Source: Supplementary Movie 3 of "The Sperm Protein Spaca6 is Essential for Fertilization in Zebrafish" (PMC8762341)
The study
The authors made zebrafish lacking Spaca6, a sperm membrane protein expressed in the testis, and examined what it does in fertilization by comparing mutant with wild-type sperm.

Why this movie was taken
It is a sperm-egg binding assay. Wild-type eggs were activated in medium and their chorion was removed by hand about 10 min later, exposing the egg surface. Sperm were then added during imaging, with focus on the egg plasma membrane. Left panel: wild-type sperm. Right panel: spaca6-/- (Spaca6 KO) sperm. Both eggs are wild type. Red is MitoTracker Deep Red, a mitochondrial dye used to label the sperm; grey is the transmitted-light image. Imaged on an LSM800 upright microscope with a 20x water-dipping objective. The printed clock (mm:ss) runs from 00:00 to 02:09 over 130 frames, about 1 s apart; whether zero is exactly the moment of sperm addition is not stated. Scale bar 50 µm.

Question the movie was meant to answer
How do wild-type and spaca6-/- sperm behave at the surface of a wild-type egg, and does their behaviour differ?

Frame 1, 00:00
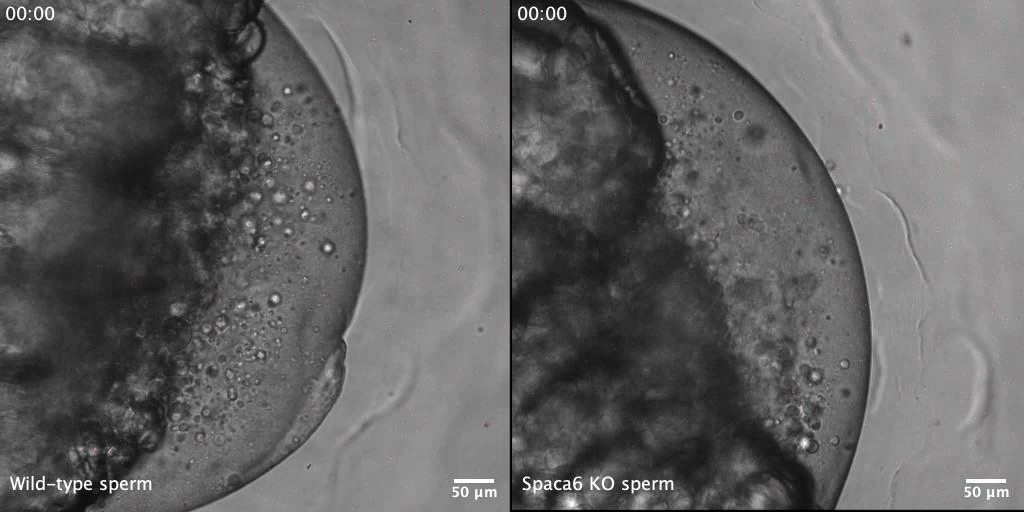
Each panel holds one wild-type zebrafish egg whose bare plasma membrane is about to meet sperm. The opaque, yolk-rich interior gives way to a clearer rim of cytoplasm containing scattered vesicles and droplets, some of which may be residual cortical alveoli or small yolk inclusions. In zebrafish, contact with water is enough to activate the egg, so cortical exocytosis and cytoplasmic streaming can begin without sperm. Normally the chorion admits sperm only through the micropyle, and because fish sperm lack an acrosome, they arrive ready to bind. The egg membrane protein Bouncer is known to be needed for that binding. With the chorion removed, many sperm can reach the membrane at once, so the assay isolates adhesion from the search for the micropyle.

The sperm genotype is the variable. In mouse, SPACA6-deficient sperm bind eggs but fail to fuse; if zebrafish Spaca6 acts only at fusion, mutant sperm should still attach, whereas a role in adhesion should leave the egg bare.

At 00:00 neither egg carries an evident layer of MitoTracker-labelled sperm, and only faint specks lie in the medium, so this is effectively the pre-binding state. The left egg's surface has a local fold or bulge, possibly from dechorionation or cortical contraction.

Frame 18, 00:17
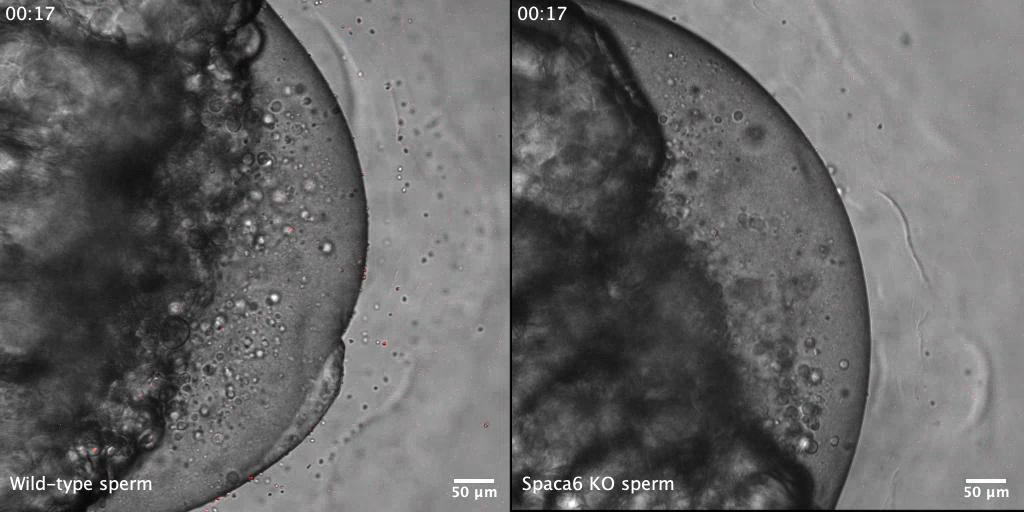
Wild-type sperm have reached their egg, and the first of them are already being held at its bare membrane. Isolated cells appear in the medium by about 00:06 to 00:08, and by 00:17 many surround the egg. From about 00:08 to 00:15 several sperm, seen mainly in transmitted light, take up fixed places on the smooth membrane above the fold and keep them through 00:17, while others touch and move on; a few MitoTracker-labelled points also lie along the edge. Zebrafish sperm are known to start swimming when dilution lowers the surrounding osmolality, and the midpiece mitochondria that carry the dye help supply ATP to the flagellum. Swimming and flow from the sperm addition probably both deliver them here. Staying put for several seconds while neighbours leave is what adhesion predicts, possibly through Bouncer, though longer residence would make the case firmer.

The spaca6-/- side is still nearly free of sperm: only a few dark, sperm-sized specks enter near the egg at 00:17. Its clean membrane therefore reflects late arrival or low local density, and cannot yet be read as failed adhesion. A fair comparison needs mutant sperm at similar density.

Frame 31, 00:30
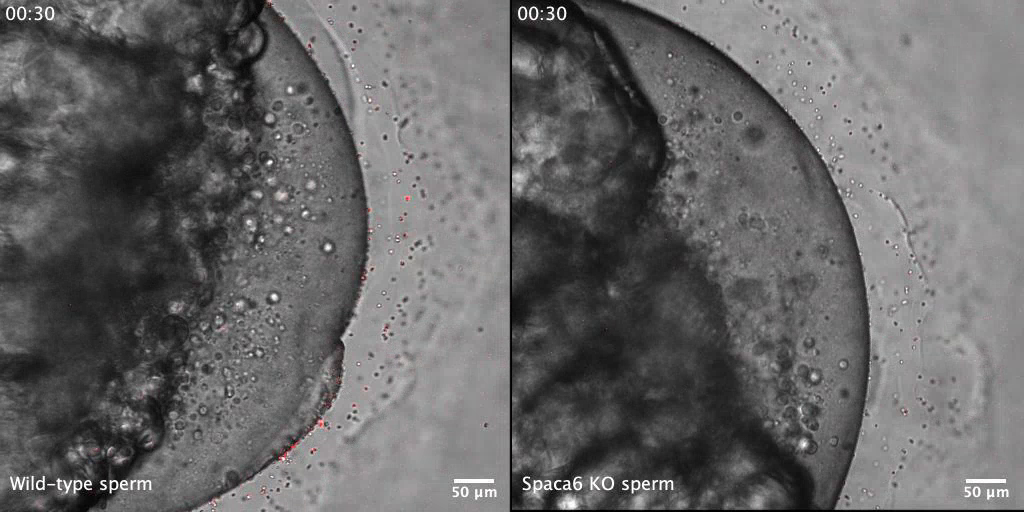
Spaca6-/- sperm have now reached their egg, so the clean membrane at 00:17 did reflect late arrival. They thicken in the surrounding medium from about 00:21 to 00:24 and are abundant by 00:28. Small sperm-sized bodies then begin to dot the egg's outline, giving it a finely beaded edge by 00:30. The mutants can therefore swim or be carried to the membrane and touch it; whether they stay is still open, because many have had only seconds of contact.

Wild-type sperm keep accumulating on their egg. MitoTracker-labelled cells are densest along the flank below the surface fold and grow in number there, while further sperm, many visible only in transmitted light, join the early arrivals that have held fixed places on the smooth membrane above the fold. Retention on smooth as well as folded membrane favours adhesion over chance collision, although local flow may concentrate sperm on the lower flank. The weaker MitoTracker signal at the mutant-exposed egg is not a count of bound sperm, since many sperm there are visible only in transmitted light, perhaps through uneven dye loading or focus.

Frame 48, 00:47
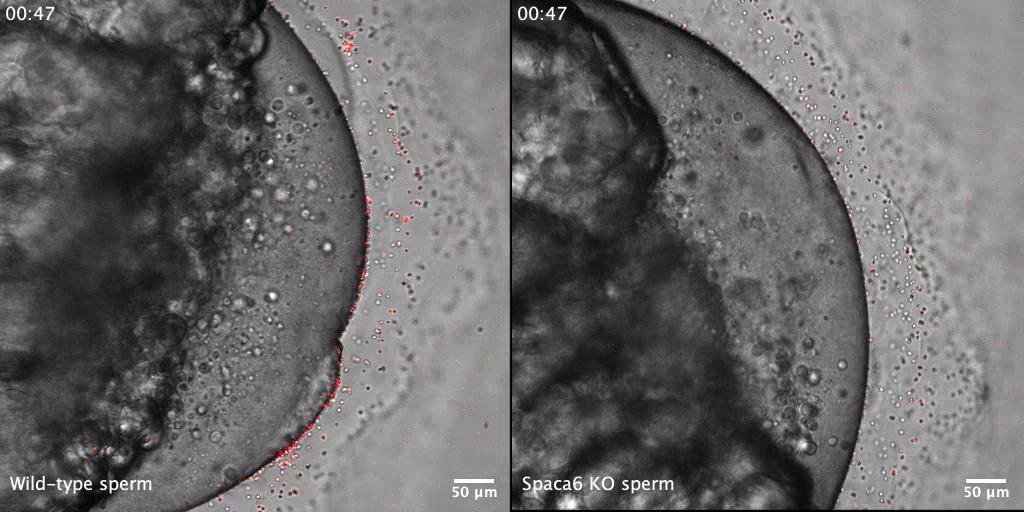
Wild-type sperm are now being retained by the egg in growing numbers: MitoTracker-labelled cells form an increasingly continuous layer on the flank beside and below the fold and fill in along the smooth, rounded membrane above it, and labelled coverage of the visible edge rises from about a tenth at 00:30 to about a third. Some sperm above the fold have held their places for more than 25 s, which makes trapping by the fold an unlikely explanation and favours adhesion, plausibly through Bouncer. Whether any sperm fuses cannot be read from this signal.

Spaca6-/- sperm have become dense around their egg, so lack of supply no longer explains its sparse edge. Labelled mutants touch the membrane at scattered points between 00:36 and 00:45, but these points shift between frames and build no comparable layer by 00:47. The mutants visible only in transmitted light do not settle either: the bodies beading the edge are replaced from one second to the next. The beading at 00:30 was therefore probably brief contact, and poor labelling cannot explain the missing layer. This points to an adhesion defect, unlike in mouse, but the mutants arrived later and need longer observation.

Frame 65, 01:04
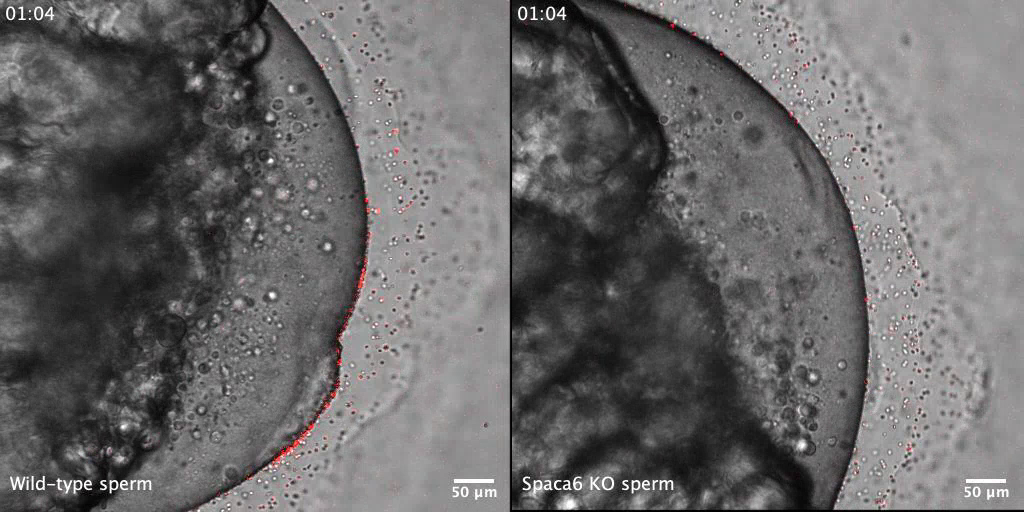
Wild-type sperm stay attached while their neighbours in the medium keep changing position. The MitoTracker-labelled layer persists from 00:47 to 01:04, filling in along the flank below the fold and on the smooth membrane just above it; more than nine in ten labelled sites are still occupied 5 s later. Residence this long favours true adhesion over collision. The upper membrane is visited by sperm but keeps almost none, so delivery alone does not explain its bareness and local receptivity may differ.

Spaca6-/- sperm still fail to build such a layer. Labelled mutants touch the egg in ones, twos and small clusters, but these contacts appear at different places rather than accumulating, and sites occupied in one frame are refilled 5 s later no more often than chance would give. Their late arrival is now a weak explanation: they have had about 35 s in a dense suspension, roughly the time in which wild-type sperm formed their layer. Reaching the membrane thus seems intact, while stable holding is impaired. Other work places Spaca6 with Izumo1 and Tmem81 in a zebrafish sperm complex that is suggested to bind Bouncer [PMC11052572], so its loss probably removes that grip. Brief attachment remains possible, but a hidden layer of dim bound cells does not: sperm seen only in transmitted light do not hold their places along this edge either.

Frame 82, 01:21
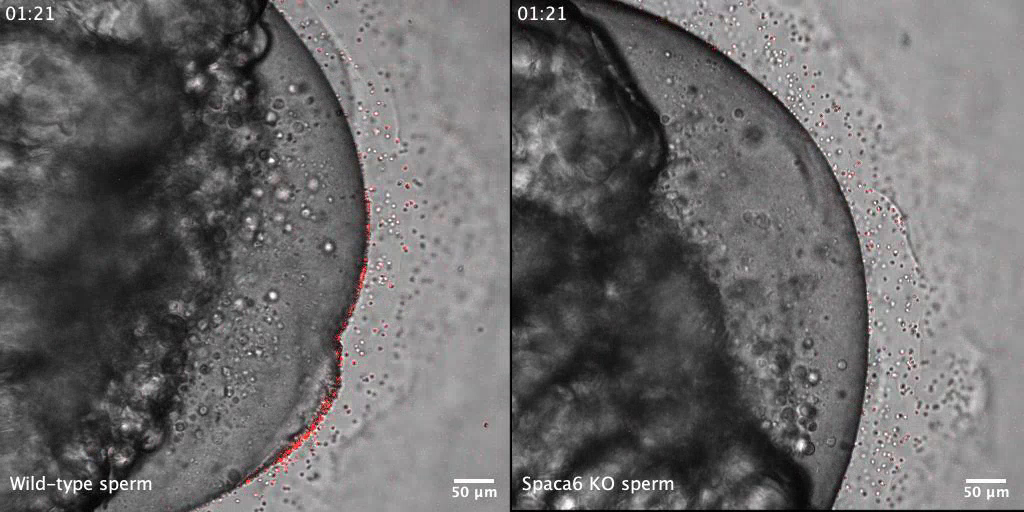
Wild-type sperm hold their places and go on recruiting. The MitoTracker signal bound along the egg rises by more than a third between 01:04 and 01:21, while labelled coverage of the visible edge grows more slowly, to about half. New sperm therefore mostly thicken the layer on the flank below the fold and fill gaps on the smooth membrane above it, rather than claim new territory, although brighter dye in some long-held sperm adds to the rise. The signal from free sperm changes much less, so the gain belongs to the membrane and not to a general brightening. Zebrafish sperm are known to stay motile for a few minutes after activation [PMC4749565], so arrival can plausibly continue throughout this interval.

Spaca6-/- sperm still reach the membrane but let go. A small group gathers at the egg's upper flank around 01:10 to 01:12 and has largely dispersed by 01:15, and the labelled contacts seen higher up at 01:04 are gone by 01:21. Mutants remain crowded beside the membrane, so supply is not limiting. Such brief residence points to failed retention rather than failed encounter, consistent with a weakened Bouncer-binding complex.

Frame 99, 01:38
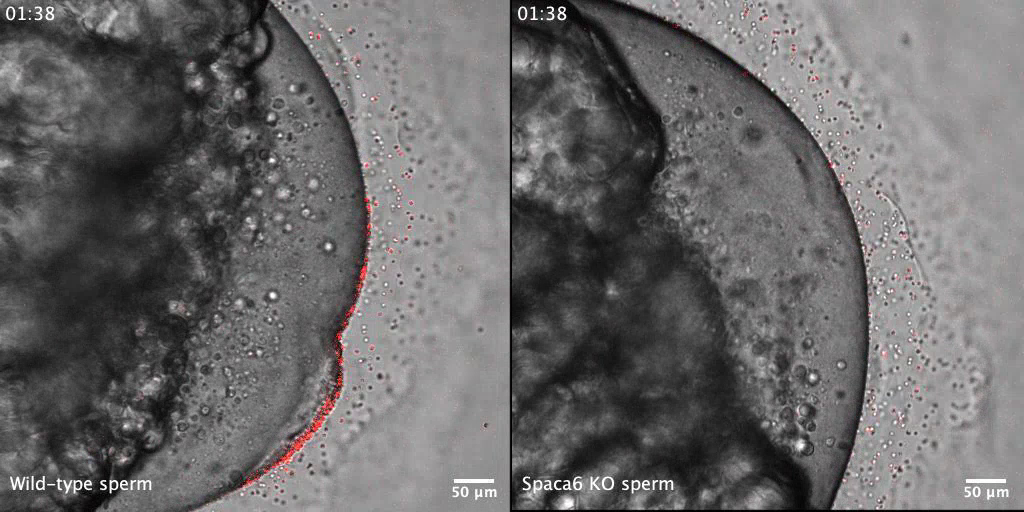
Wild-type sperm remain anchored and their layer keeps filling. MitoTracker-labelled cells cover the flank below the fold and the smooth membrane just above it, and the bound signal rises by about a quarter from 01:21 to 01:38 while the signal from free sperm stays steady. The labelled margin toward the upper membrane barely advances, so growth is infilling: accessible sites inside the zone are still being taken. One labelled sperm, starting at that margin at about 01:29, creeps some 35 µm along the upper membrane and is gone soon after 01:38, so even a wild-type sperm can touch this membrane without being held. That fits lower receptivity there, though one cell proves little.

Spaca6-/- sperm keep meeting the egg without accumulating. Labelled mutants touch its shoulder around 01:24 and again at 01:38, but the points between do not build into a layer. Some also line a thin boundary in the medium, perhaps debris or part of the mount, so crowding near the egg need not mean attraction to it. More than a minute of dense exposure makes late arrival an unlikely explanation and strengthens the case for defective stable adhesion.

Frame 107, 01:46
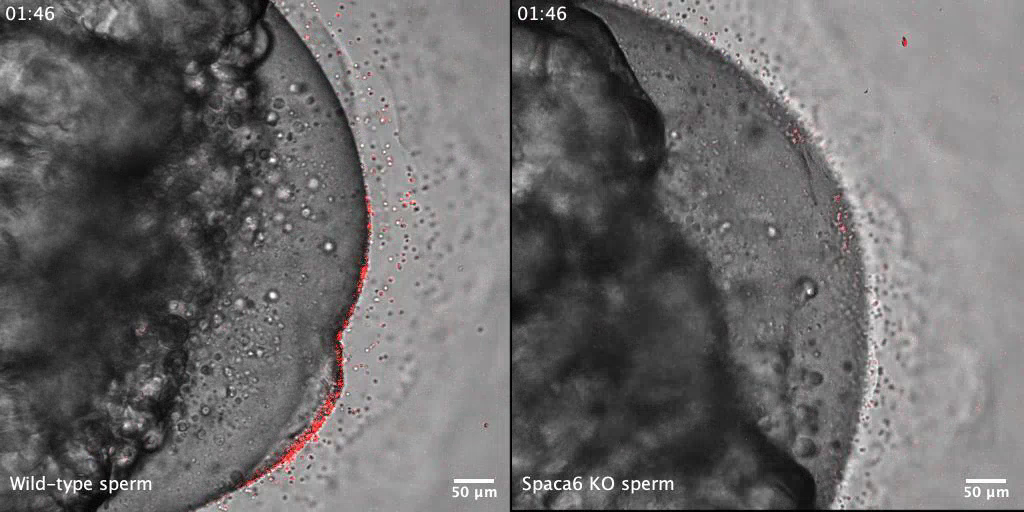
Spaca6-/- sperm still fail to accumulate along the egg's outline through 01:45, where scattered labelled cells touch the membrane at changing places. At 01:46 the mutant panel jumps to another focal plane, so the two labelled groups that appear just inside the outline, near a fine surface crease, were not recruited in that second. They were probably already lying over the egg's curved surface, out of focus, as were unlabelled sperm-sized specks around them. They may be weakly bound, settled onto the egg, caught at the crease or merely passing in the medium above it; one frame cannot tell. My earlier notes sampled only one optical section, so they show poor retention along that rim rather than a completely bare egg. If these sperm stay put, some adhesion without Spaca6 would remain possible.

Wild-type sperm keep their dense layer in an unchanged plane, gaining little over these eight seconds, with no clear advance of its edge.

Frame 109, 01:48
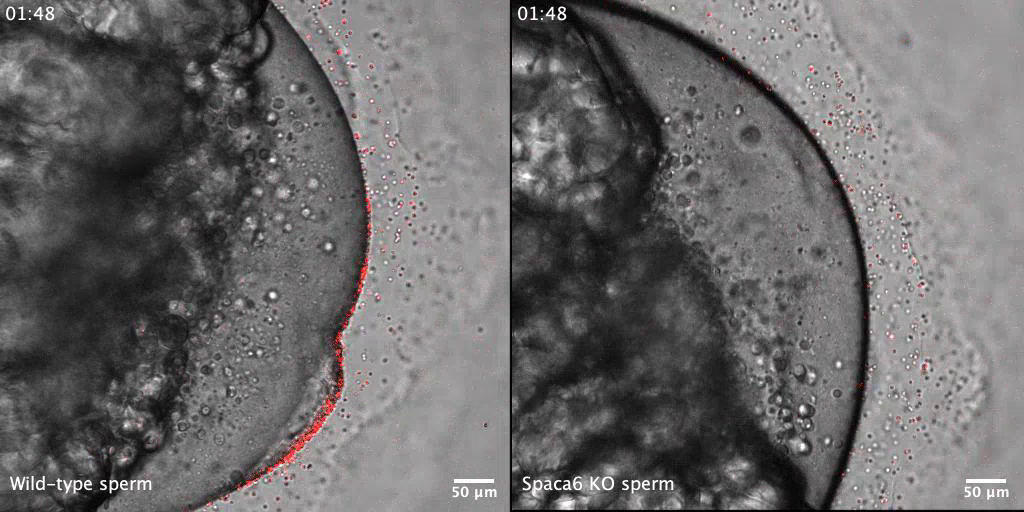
Spaca6-/- sperm form no adherent layer at a further depth of the egg that comes briefly into view. The focus returns near its original plane at 01:47, where a few labelled mutants touch the egg's shoulder, and then jumps to a third plane at 01:48, where only isolated points lie along the outline although many sperm are in focus in the medium just outside it. This partly eases the concern at 01:46 that a dense bound layer had been missed because one section was sampled, but it is a single glimpse. The edge's dark contrast could hide unlabelled sperm, but should not mask a MitoTracker-rich layer like the wild-type one. The two groups near the crease leave view with the focal change, so their loss is not evidence of detachment, and limited attachment without Spaca6 remains possible.

Wild-type sperm stay anchored along the same flank while free neighbours shift, which fits continuing stable adhesion.

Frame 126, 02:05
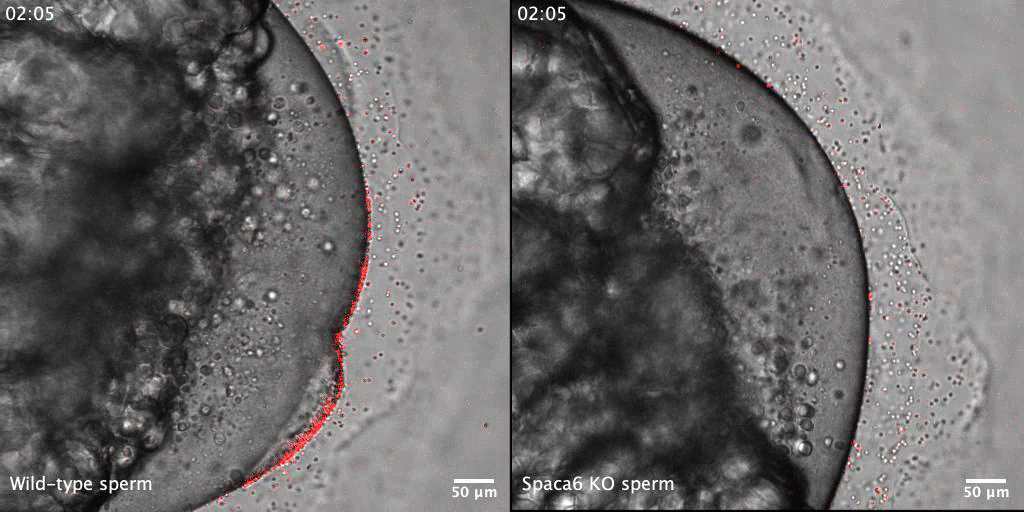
A few spaca6-/- sperm now hold on to the egg for many seconds, although they build no layer. The usual plane is back by 01:49. A small labelled group drifts in from the medium and touches the flank at about 01:54; one contact then stays on the membrane through 02:05, slipping only several micrometres. A second separates from it at about 01:58 and creeps along the egg's edge in the other direction, covering roughly 30 µm in 7 s, at about 4 µm/s. Another contact on the shoulder is visible from about 01:54 and stays in nearly the same place. The step-by-step paths make the same sperm or small clusters more likely than successive visitors. Wild-type sperm in the layer do not creep like this, so these mutants seem to have a loose grip that neither fixes them nor lets them go at once, probably because the Bouncer-binding complex is compromised. Surface drag or a sperm clump trapped by its own swimming could look similar. Slow focal drift may also bring a few contacts into view, but the flank group is seen arriving. The labelled groups near the crease do not reappear, but the focal plane may differ.

Wild-type sperm remain fixed while their layer gains a little more, mostly before about 01:54. Its upper margin then begins to advance in scattered cells along the smooth membrane. Fusion remains unresolved.

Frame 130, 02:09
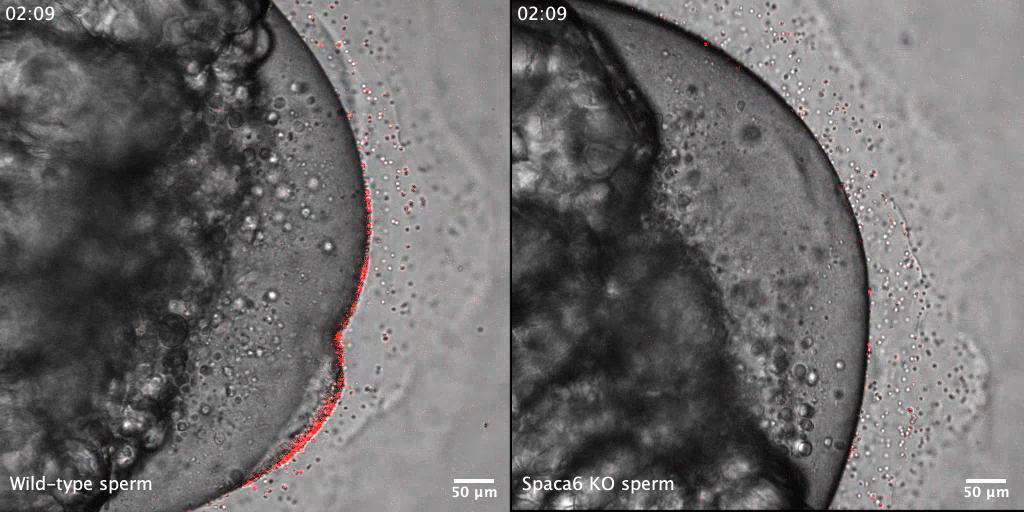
Over these last seconds, a few spaca6-/- sperm keep hold of the egg while their free neighbours change places. The flank contact present since about 01:54 is still there at 02:09, some 15 s after landing, and looks slightly larger; the one that crept away from it slows and stays on the membrane, and the shoulder contact persists. A weak residual grip is therefore likely in a few cells or small clusters. They remain rare: labelled mutants cover about a tenth of the visible edge, against more than six tenths for wild type, although the mutant suspension is at least as crowded in transmitted light.

Wild-type sperm keep their continuous layer, whose total signal is now steady, while scattered labelled cells extend its upper margin further along the smooth membrane. The highest part of the edge still keeps none.

In this one pair of eggs, sperm lacking Spaca6 reach the membrane but are poorly retained. That places the defect at or before stable adhesion, probably because a Bouncer-binding sperm complex is compromised. Immobility is an unlikely cause, since spaca6-/- sperm swim in the study's motility movie, though swimming was not measured here. Whether Spaca6 also acts in fusion cannot be judged here.

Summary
The egg's bare membrane is the adhesive partner here: water contact had already activated the egg, and dechorionation removed the micropyle as the only way in. At 00:00 neither egg carries a sperm layer. Wild-type sperm begin to hold fixed places from about 00:08 to 00:15, and by 00:47 MitoTracker-labelled cells line the flank around the surface fold. The layer keeps filling: labelled coverage of the visible edge rises from about a third at 00:47 to half at 01:21 and more than six tenths at the end, and the bound signal levels off only from about 01:54. Nearly every labelled site is still occupied 5 s later while free sperm keep moving. Such residence indicates adhesion, which other work suggests depends on egg Bouncer and a sperm Izumo1–Spaca6–Tmem81 complex [PMC11052572].

Spaca6-/- sperm arrive later, becoming abundant by 00:28. Despite more than 90 s in a dense suspension, they make mostly momentary contacts; even those visible only in transmitted light do not keep their places. Focal jumps at 01:46 and 01:48 show labelled groups over the egg surface, of uncertain attachment, and no layer at one further depth. From about 01:54 a few contacts last, one for some 15 s and another creeping along the membrane at about 4 µm/s, so weak residual binding is likely. Loss of Spaca6 probably destabilizes the Bouncer-binding complex, although no molecule is visualized.

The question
Yes, their behaviour differs: wild-type sperm reach the egg and stay, whereas spaca6-/- sperm reach it but rarely stay. The contrast is plain at 00:47 and, once mutant supply is ample, at 01:21, 01:38 and 02:09. Late arrival, low density and poor labelling do not explain it: the mutant suspension becomes at least as crowded, and unlabelled mutants also fail to settle. The movie answers clearly for stable retention in this pair of eggs, but only partly for mechanism. Mutants are motile and gather at the micropyle in the study's other movies, so immobility is unlikely, though swimming was not measured here. Because the wild-type egg's own upper membrane also keeps almost no sperm, the mutant panel could by chance show a less receptive stretch; one pair of eggs cannot exclude this. Neither complete loss of binding nor any role in fusion can be judged; the defect appears at or before stable adhesion.

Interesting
Wild-type binding is regional: the flank fills while the highest part of the edge is visited but keeps almost no sperm, and the margin between them advances only late (after about 01:54). One wild-type sperm even creeps onto the bare stretch and leaves (01:29 to just after 01:38). Receptivity may vary across the membrane. Confidence is high in the pattern, low in the cause. Map binding around whole eggs, rotate them relative to sperm addition, and compare with tagged Bouncer.

The egg still binds many sperm roughly ten minutes or more after activation. Activation therefore does not quickly abolish adhesion, so blocks to extra sperm may rely on the micropyle or on preventing fusion. Confidence is high for binding, moderate for the inference. Add sperm at set times after activation and score binding and DNA transfer separately.

A few mutants hold on loosely and slide (01:54 to 02:09), unlike the fixed wild-type layer. Spaca6 may be needed to turn a first loose contact into a fixed one. Confidence is moderate that the contacts are continuous, low for the idea. Track single sperm at high speed, and compare dwell time and creeping on wild-type and bouncer-/- eggs, including immotile sperm.

